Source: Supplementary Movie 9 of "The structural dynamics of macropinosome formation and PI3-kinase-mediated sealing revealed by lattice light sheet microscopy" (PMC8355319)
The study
The authors film living mouse macrophages in 3D to follow the plasma membrane and PI3-kinase (PI3K) activity during ruffling and macropinocytosis, the uptake of extracellular fluid into large vesicles called macropinosomes.

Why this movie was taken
It is part of the description of cells without added stimulus or inhibitor. The cell is a fetal liver macrophage stably expressing Mem-mNG (mNeonGreen on the plasma membrane, also kept on vesicles derived from it) and AktPH-mSc (mScarlet-I on the Akt PH domain, which binds the PI3K products PIP3 and PI(3,4)P2). The same region is shown twice: left, a blue isosurface of the membrane probe, which hides the interior; right, volumetric intensity of Mem-mNG (green) and AktPH-mSc (magenta), in which internal signal is visible. White lines outline the imaged volume, 27 x 22 x 16 µm, seen tilted by about 25 degrees. One volume about every 8 s; the clock is min:s, 00:00 to 13:18. No scale bar.

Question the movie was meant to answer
How do the membrane surface and the AktPH signal in this region change over time, and how are they related in space?

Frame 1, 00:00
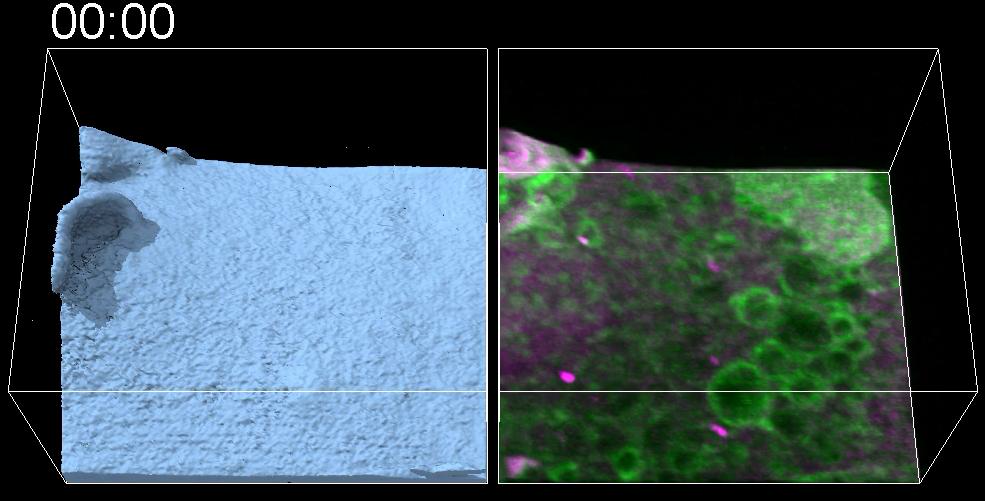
This fetal liver macrophage samples its surroundings by macropinocytosis. In macrophages generally, actin polymerisation pushes the plasma membrane into ruffles, some ruffles curl or fold into cups, and closed cups become fluid-filled macropinosomes that shrink, fuse and mature. PI3K makes PIP3 in the membrane, which helps organise actin and close the cup; phosphatases later remove it. AktPH-mSc reports PIP3 and PI(3,4)P2 by leaving the cytosol for membranes that carry them, while Mem-mNG marks the plasma membrane and vesicles derived from it. With no stimulus or inhibitor added, the movie asks where and when spontaneous ruffling and PI3K activity coincide.

At the start, activity is confined to one side of the region. There the membrane rises into a peak, and beside it a curved ruffle arches over the surface with its concave face inward, possibly the start of a cup; the dark area beneath it is at least partly a rendered shadow, not a proven hollow. AktPH is concentrated around the peak, while most of the remaining surface is low and only finely textured. Inside, many Mem-mNG-ringed vacuoles with dark lumens lack an obvious AktPH coat, as expected of older macropinosomes past their PI3K phase, though their origin was not filmed. A few compact AktPH spots lie among them, identity unknown. A broad vacuole-free zone with diffuse AktPH is probably the nucleus holding free probe, not PI3K product. The evenly Mem-mNG-bright domain at the far corner is unidentified.

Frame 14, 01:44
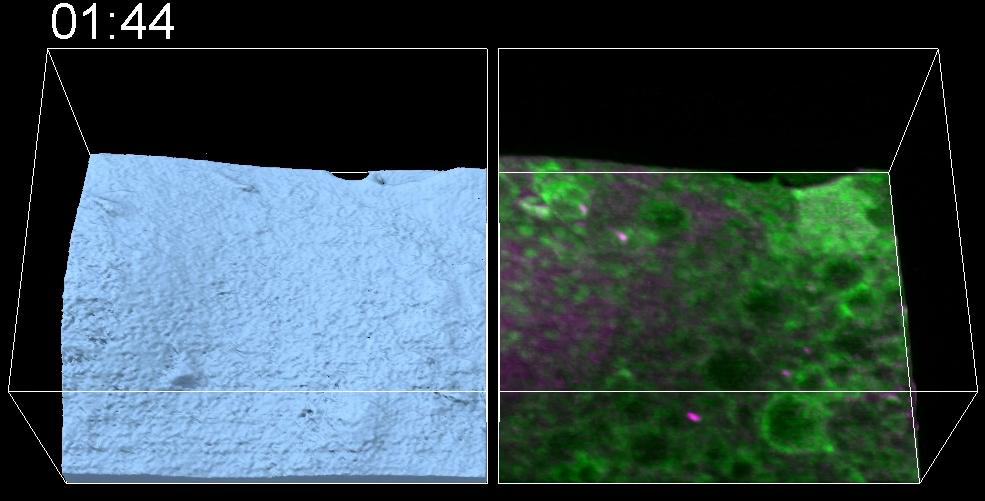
The macrophage completes a burst of ruffling within about 100 s and then quiets this patch of surface. The initial curved ruffle splits into two folds that subside by 00:48, with no cup closure visible. Meanwhile the neighbouring peak throws up a new ruffle, probably driven by actin, which becomes a thin projecting fold by 00:48, rich in AktPH. It collapses to a rounded mound by 01:12, still AktPH-positive, and is nearly flat by 01:44. AktPH fades with it, leaving traces beside Mem-mNG-ringed vesicles, so PIP3/PI(3,4)P2 is probably being removed as the fold is resorbed. Collapse may have trapped fluid, but one ring beneath was present by 00:16, before this ruffle rose, so uptake is unproven.

Small ruffles elsewhere coincide with brief AktPH streaks, including one seen over the large vacuole at 00:48, so some apparently internal AktPH is probably surface signal seen in projection. The large vacuole persists without an obvious coat.

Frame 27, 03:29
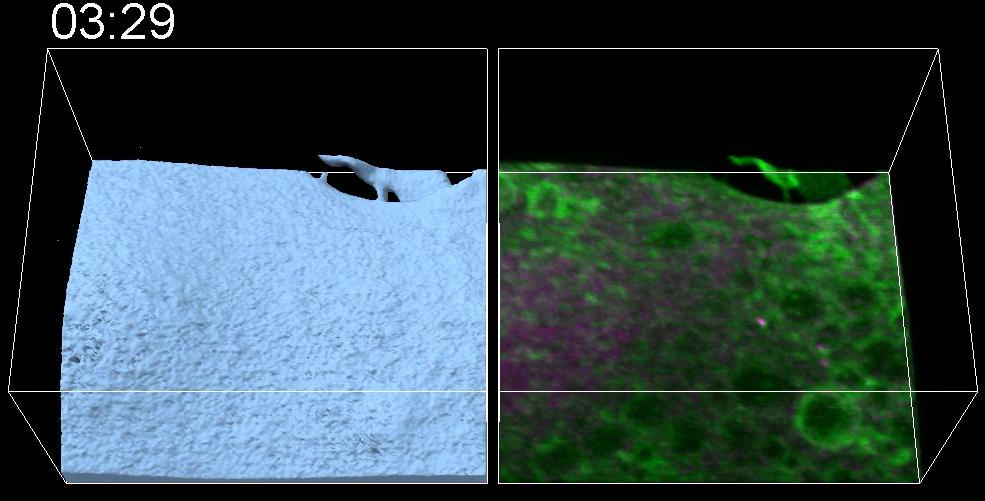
The macrophage opens a new ruffling site at the far edge, beside the Mem-mNG-bright domain, and here PI3K activity and membrane extension separate in time. A Mem-mNG-bright mound is already up at 02:09; AktPH appears on it from 02:17, is strongest on its crest at 02:33 to 02:41, and is no longer evident by 02:57. The membrane keeps remodelling: it widens into a sheet, lifts at 03:13, and by 03:29 is an overhanging, stalk-supported fold. PIP3/PI(3,4)P2 therefore probably marks a brief early phase, just after the membrane first rises, with actin shaping the fold after the lipid is cleared. No closed cup is visible. The space opening beneath the fold holds no cell signal at all, and the Mem-mNG-bright domain shrinks alongside it, so the cell's thin margin there is probably retracting or sinking out of the imaged volume. Ruffles at the near edge come and go by 02:57 without obvious AktPH.

One compact AktPH spot, apparently the same throughout, moves from the far vesicle cluster toward the centre beneath a smooth surface. This suggests a travelling vesicle, so not all internal-looking AktPH is projected ruffle signal. The large vacuole stays uncoated.

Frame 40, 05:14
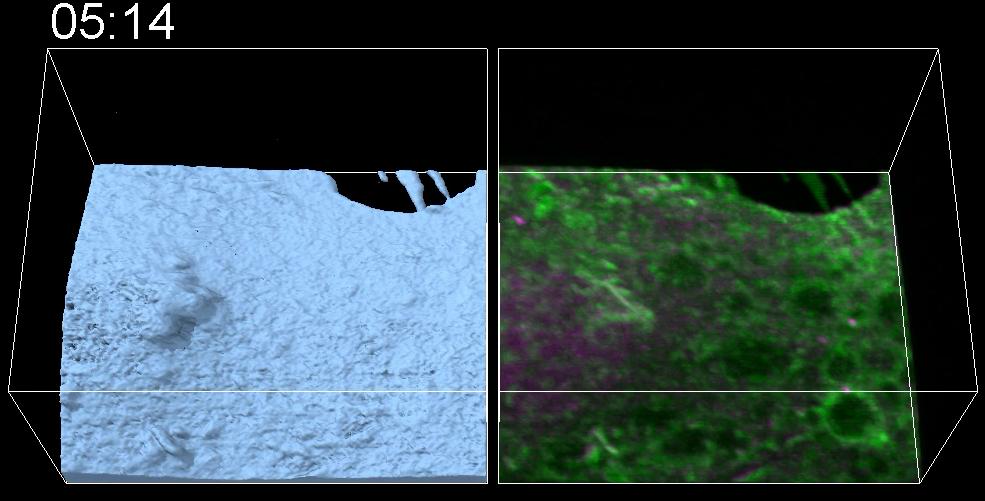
The macrophage pulls down its far-edge fold and starts a new ruffle on the central surface that folds in on itself and may trap a first macropinosome. The overhang disappears by 03:45; a membrane flake above the surface at 04:02 and 04:18 is probably its thin tip or a sheet entering from outside the volume. The remaining sheet narrows to isolated struts, still without clear AktPH.

The new ruffle, probably actin-driven, begins as a bump at 04:42 and curls into a rounded, dome-like fold by 04:58, where Mem-mNG outlines a ring, suggesting a cup. At 05:06 the fold sinks and the ring tightens to a narrow wedge; by 05:14 only low ridges remain at the surface. This is how a small cup would close, but a collapsing fold would look similar and no round vesicle is resolved yet. AktPH is weak throughout, slightly clearer on the ridges, so PI3K product here does not lead the folding, and my early-phase reading cannot be general. A smaller ruffle with faint AktPH appears near the front edge.

The travelling AktPH spot continues to the vacuole-rich side, consistent with vesicle transport; another appears in the far vesicle cluster.

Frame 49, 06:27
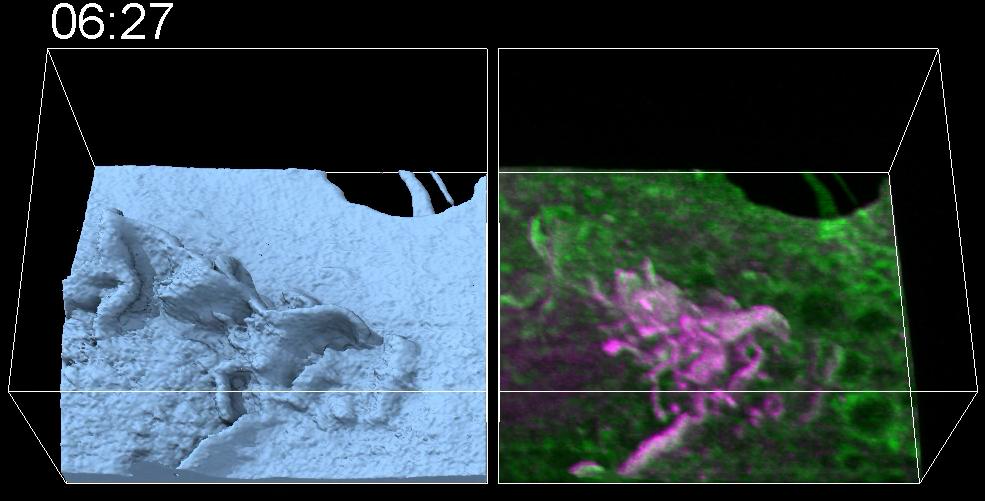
The macrophage recruits intense AktPH at the site where its central cup has just folded down, probably onto a newly enclosed macropinosome, and then launches its largest ruffling burst so far. The surface there is nearly flat at 05:22, with a Mem-mNG loop still outlined beneath it. An AktPH patch appears beside this loop at 05:30 and becomes intense by 05:38 to 05:55. Seen side-on in the study's companion movie of the same volume, the patch sits at the base of the new fold rising over it, not in its dome. PIP3/PI(3,4)P2 therefore rises about 20 to 50 s after the fold went down. In growth-factor-stimulated macrophages PIP3 peaks about 20 s after a ruffle closes into a cup (PMC4310286). An enclosed vesicle would explain this best, though packed basal folds remain possible.

Separate small ruffles emerge toward the vacuole-rich side and front edge, and their AktPH strengthens as they grow into curled sheets by 06:11. Because they start apart before crowding together, new sites are probably triggered locally rather than one fold simply advancing.

By 06:27 AktPH fills a tangle of folds and a long front-edge sheet, whereas the tall fold on the opposite flank is rich in Mem-mNG but has little AktPH. High PIP3/PI(3,4)P2 thus accompanies most, not all, protrusion. The large vacuole remains uncoated.

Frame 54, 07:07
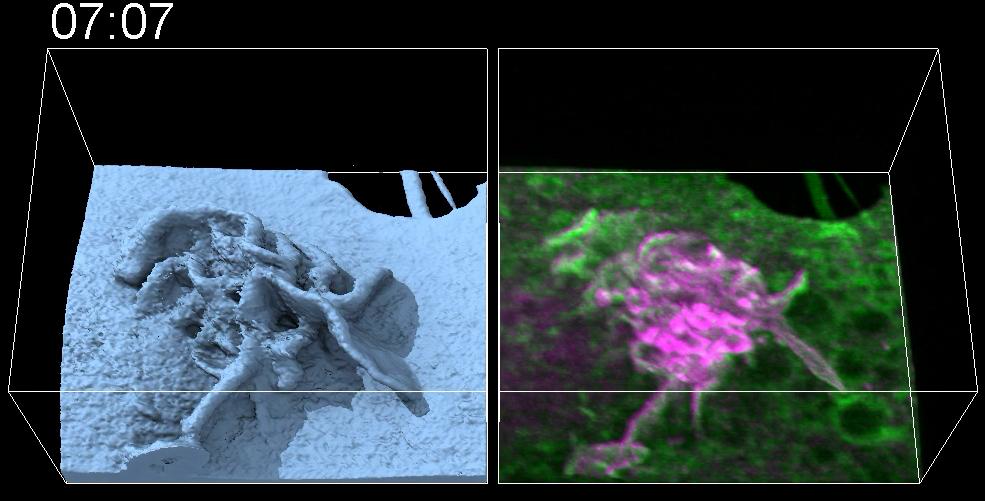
The macrophage gathers its scattered ruffles into one folded hub, while tall sheets rise from its margins. The low ruffles toward the vacuole-rich side flatten by 06:43, as the neighbouring sheet lengthens into a thin blade and inner folds buckle together. By 07:07 ridges radiate from the hub and enclose deep pockets, which are likely forming cups.

AktPH now concentrates in the hub, first as rounded blobs around 06:51 and then as packed loops. Stacked membrane would brighten both probes, but AktPH is about twice as bright as Mem-mNG here on the display scale and only about equal to it on the blade, so PIP3/PI(3,4)P2 is probably truly enriched. In other macrophages, ruffle walls can confine these lipids to cups, and that may be happening here. The long blade pales slightly in AktPH as it extends, and the younger branch rising beside it from 06:51 carries less AktPH than the blade, with a Mem-mNG-rich lip. New protrusion therefore does not have to start rich in PI3K product; some sheets seem to be pushed out with little of it. The opposite flank's curved wall remains mostly Mem-mNG-rich, though its side nearest the hub carries some AktPH. The loops could be new macropinosomes or still-open folds; no closure is resolved.

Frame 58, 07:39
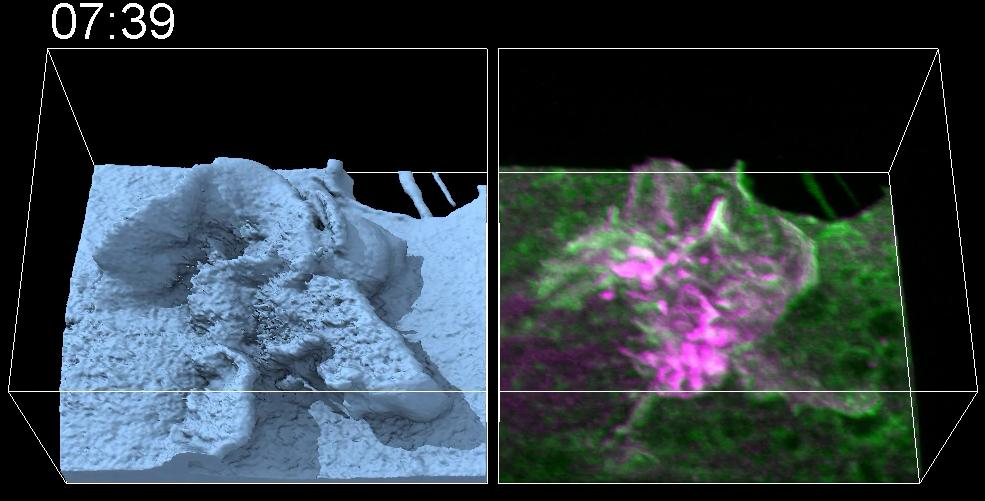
The macrophage converts its narrow ridges into broad veils, while strong PI3K signalling stays near their bases. The long blade widens steadily into a wide sheet, the younger branch swells into a rounded veil, and the opposite flank's wall flares outward. From 07:31 a tall, faintly AktPH-positive sheet also rises behind the hub. Actin growth along the sheet margins probably drives this spread.

AktPH in the hub breaks up into bright clusters and loops, one mass toward the front edge and another at the base of the flank wall. The blade keeps losing AktPH relative to Mem-mNG as it widens, which fits lipid removal or dilution into added membrane. The younger branch does the opposite: its AktPH rises a little as it swells, so the two neighbouring sheets reach similar, modest levels by 07:39. The front-edge sheet also loses AktPH, yet curls into a cup-like rim by 07:39, so shaping again outlasts the strong signal.

The sheets now overhang several pockets, which could help trap fluid, but the bright loops may be basal folds or new macropinosomes; closure remains unresolved.

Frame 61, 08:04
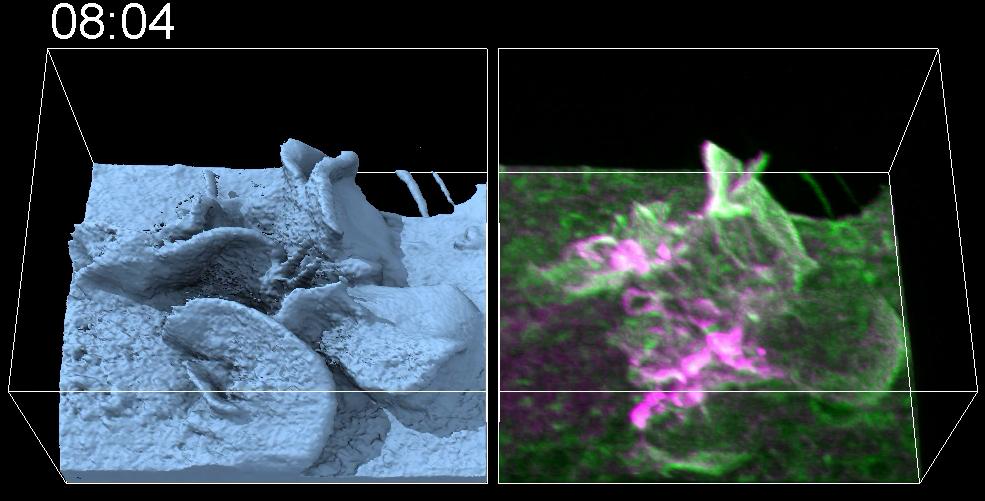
The macrophage enlarges its front and side veils while the opposite flank's wall leans over, and strong PI3K signalling stays mainly at their bases. The front-edge cup-like rim grows into a broad, rounded veil by 08:04, instead of closing visibly. Its outer lip is Mem-mNG-rich with little AktPH, whereas AktPH condenses from the hub's packed clusters into a branching band near the base. The long blade's veil likewise spreads outward with a pale rim. Actin growth probably continues at these edges after PIP3/PI(3,4)P2 falls, or without much lipid there.

The flank wall curls forward by 07:56 until its lip overhangs a hollow. Seen side-on in the study's companion movie, it stays tall, so it is folding over and not collapsing. Beneath it the AktPH mass opens into loops with dark lumens by 08:04, as expected if this fold is enclosing fluid. The far-side ridge rises into a forked crest that is Mem-mNG-bright with moderate AktPH, well below the hub's; the thin AktPH line along its edge is no wider than the slight offset between the two channels. One AktPH ring in the hub persists from 07:56 to 08:04, a candidate macropinosome, though an open fold could look the same.

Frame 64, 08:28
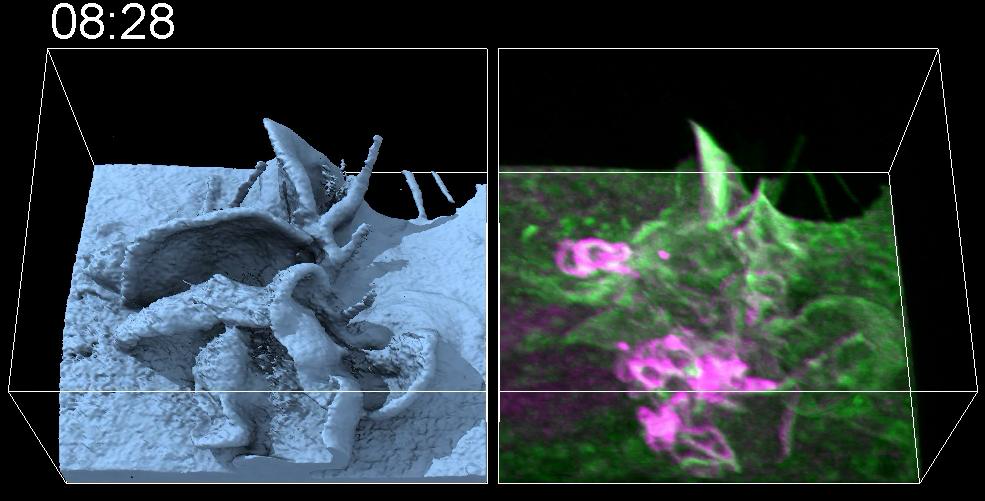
The macrophage now folds its veils inward, and PI3K signal resolves into rings that are its best macropinosome candidates so far. Beneath the opposite flank wall, the AktPH loops compact into adjoining rings with dark lumens by 08:12, which persist at 08:28. Seen side-on in the study's companion movie, this signal stays at the wall's base, about level with the surrounding surface, while the wall above it stays broad and concave. The rings are therefore probably vesicles just pinched off at its base, still carrying PIP3/PI(3,4)P2. Their sealing was not seen, however, so deep open pockets remain possible.

The front veil curls and buckles at its rim while a second ruffle rises inside it, from a small slit at 08:12 to a tall ridge at 08:28. AktPH spreads onto this ridge and forms loops, so new PI3K activity probably drives folding within an existing fold. AktPH also lines the side veil's curling lip, which had been pale, so signal can return at margins.

The far crest narrows to a Mem-mNG-rich blade and rod-like struts, with AktPH falling only slightly, so the struts are probably actin-stiffened supports formed before its PI3K product is cleared.

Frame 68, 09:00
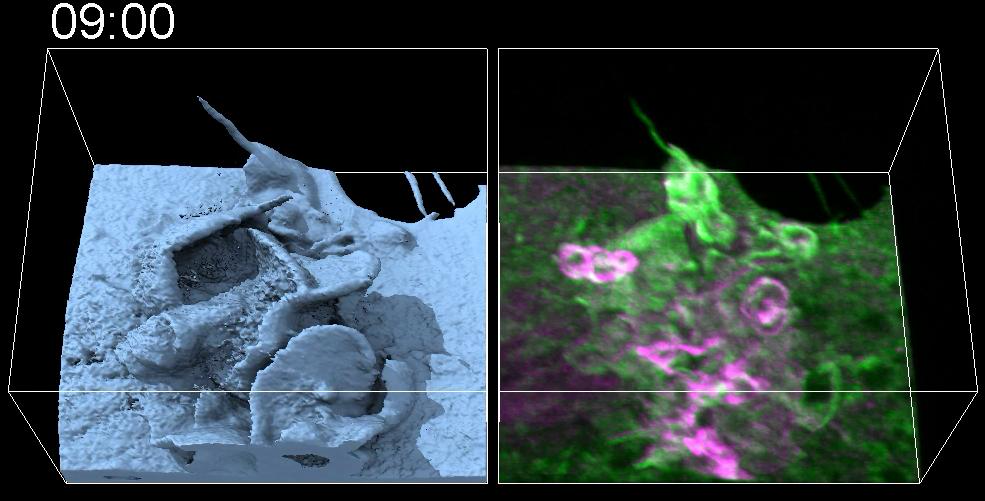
The macrophage pulls in its tall folds while AktPH rings remain inside, which strengthens the case for new macropinosomes. The flank wall's wide hollow contracts to a small pocket by 09:00, yet the rings beneath it persist as a compact row with dark lumens. Open pockets should deform with the wall, so these are probably sealed vesicles still carrying PIP3/PI(3,4)P2, although sealing itself was not seen. Near the front edge a side-on view in the study's companion movie shows folded walls meeting overhead: the channel between them, open at 08:52, is an enclosed lumen in the cut face by 09:00, a second possible cup closure.

Another candidate appears between hub and far edge. Faint loops there at 08:36 gain AktPH by 08:44 and become a rounded ring enclosing a smaller bright one by 09:00. PI3K activity probably rises as this membrane closes, but nested folds remain possible.

The far blade broadens, crumples at 08:52 and collapses into Mem-mNG-rich loops with a trailing thread, as its AktPH drops to about half. A separate Mem-mNG ring with little AktPH rounds up beside it by 09:00, so membrane can fold down without strong PI3K signal. The side veil rounds into an AktPH-poor, cup-like flap, while hub AktPH thins to streaks, consistent with lipid removal as its folds disperse.

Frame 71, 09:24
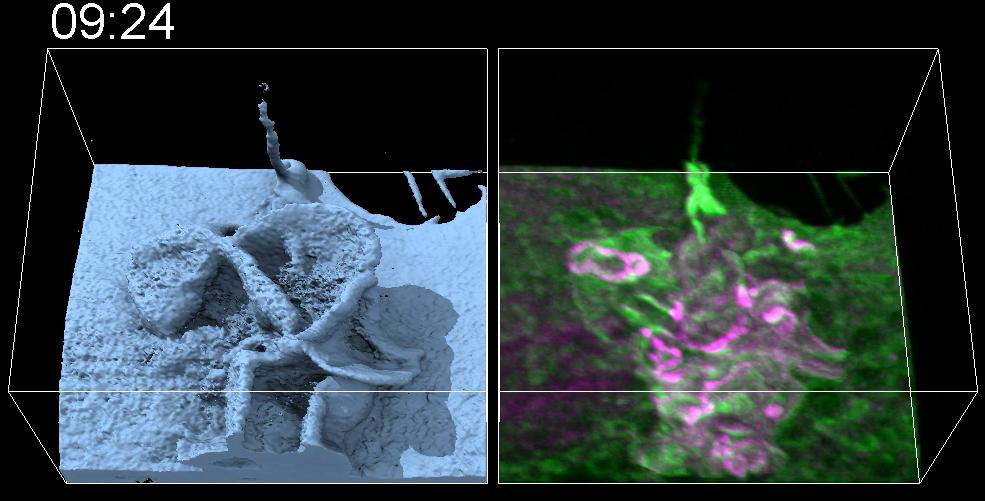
The macrophage opens a broad new cup while older folds close down or collapse, and two of its vesicles at the former flank wall appear to fuse. Beneath that wall the row of three AktPH rings persists until 09:16; by 09:24 two of them share one continuous dark lumen, while the third stays as a small separate ring at the end. Neighbours merging this way would favour sealed macropinosomes that still carry PIP3/PI(3,4)P2, though rotation could mimic fusion. The wall itself folds over into a mound, leaving a narrowed but open hollow.

Between hub and far edge, a small flap widens steadily into a deep cup, probably by actin growth along its rim. AktPH lines the base as a bright arc and is fainter on the walls. The nested ring there loses its clear outline, weakening that candidate. Nearer the far edge, the Mem-mNG ring that had rounded up by 09:00 gains bright AktPH only at 09:08 and shrinks to a compact patch by 09:24. That order, rounding first and PI3K product second, fits a new macropinosome that acquires the lipid after folding in and then shrinks, although a collapsing fold is not excluded.

At the front edge the enclosed lumen, seen side-on, narrows to a slit by 09:16 and is gone by 09:24, while a second cavity becomes enclosed beside it. The round side flap sinks into lower ridges, and the far blade thins to an AktPH-poor strand.

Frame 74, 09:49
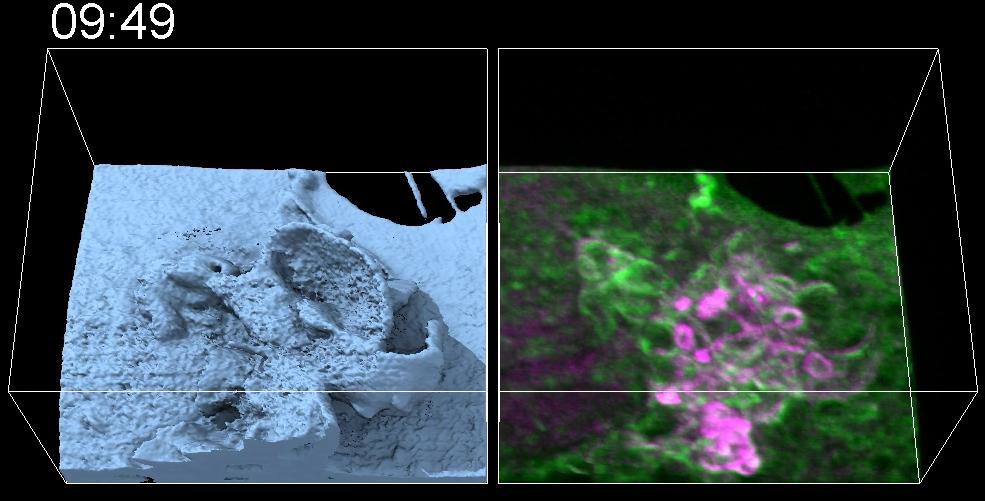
The macrophage is probably turning this ruffling burst into vesicles, with new PI3K-positive rings in the hub as older ones lose the signal. Beneath the former flank wall, the fused ring dims by 09:32 and has little AktPH by 09:49, about 100 s after the rings first appeared, yet Mem-mNG outlines a ringed compartment there as the wall sinks to low ridges. A sealed macropinosome whose PIP3/PI(3,4)P2 is being removed best explains this and could resemble the uncoated vacuoles seen at the start; still, this outline could be a leftover fold.

The large cup between hub and far edge keeps its broad, open bowl through 09:49. What closes down is a pocket on its inner side: the rim buckles inward by 09:32, forms a hooded pocket by 09:41 and leaves only a slit by 09:49, so part of a cup can fold shut while the rest stays open. AktPH in the hub sharpens from streaks into separate rings and compact spots, probable young macropinosomes, although no sealing is resolved.

The front veil collapses into a mound, where AktPH condenses into an intense mass. By contrast, the side flap lifts an AktPH-poor edge, while the far strand drops away.

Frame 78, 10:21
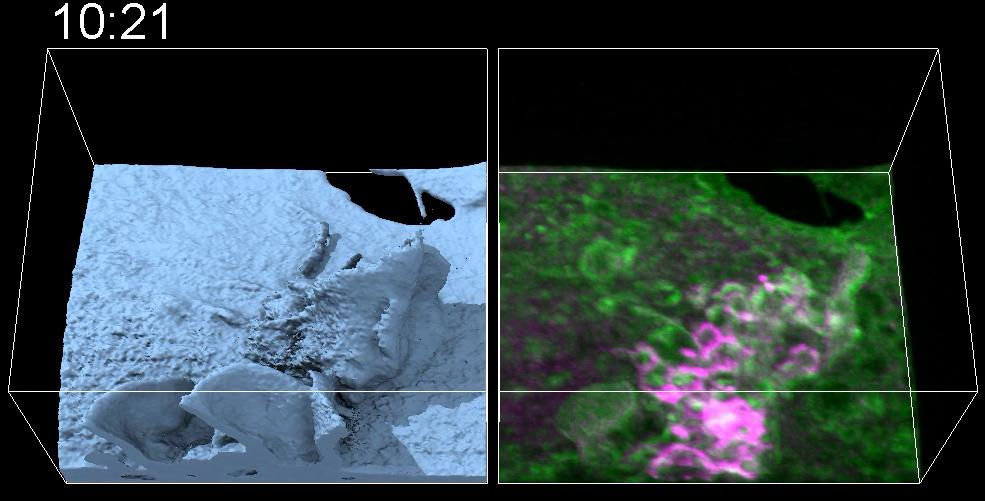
The macrophage now leaves what is probably a sealed macropinosome at the former flank wall, and starts new ruffles at the front edge. A Mem-mNG ring with little AktPH persists there from 09:57 to 10:21 while the folds above it flatten to almost smooth surface. This argues against a leftover fold and supports PIP3/PI(3,4)P2 removal from an internalised vesicle.

The large cup shrinks to a hollow by 10:05 and has no visible opening by 10:13, leaving clustered rings, many with weaker AktPH. It may have closed into vesicles or collapsed, partly hidden by the rising side flap. One AktPH ring in the hub near the flap stays visible throughout, paling by 10:21.

That flap grows quickly into a tall sheet, with a distinct AktPH line at 10:05 and 10:13, so it has regained some PI3K product. At the front, one veil rises Mem-mNG-rich with little AktPH; a second follows from 10:05 beside the intense AktPH mass, which opens into loops, so PI3K activity differs between neighbouring ruffles.

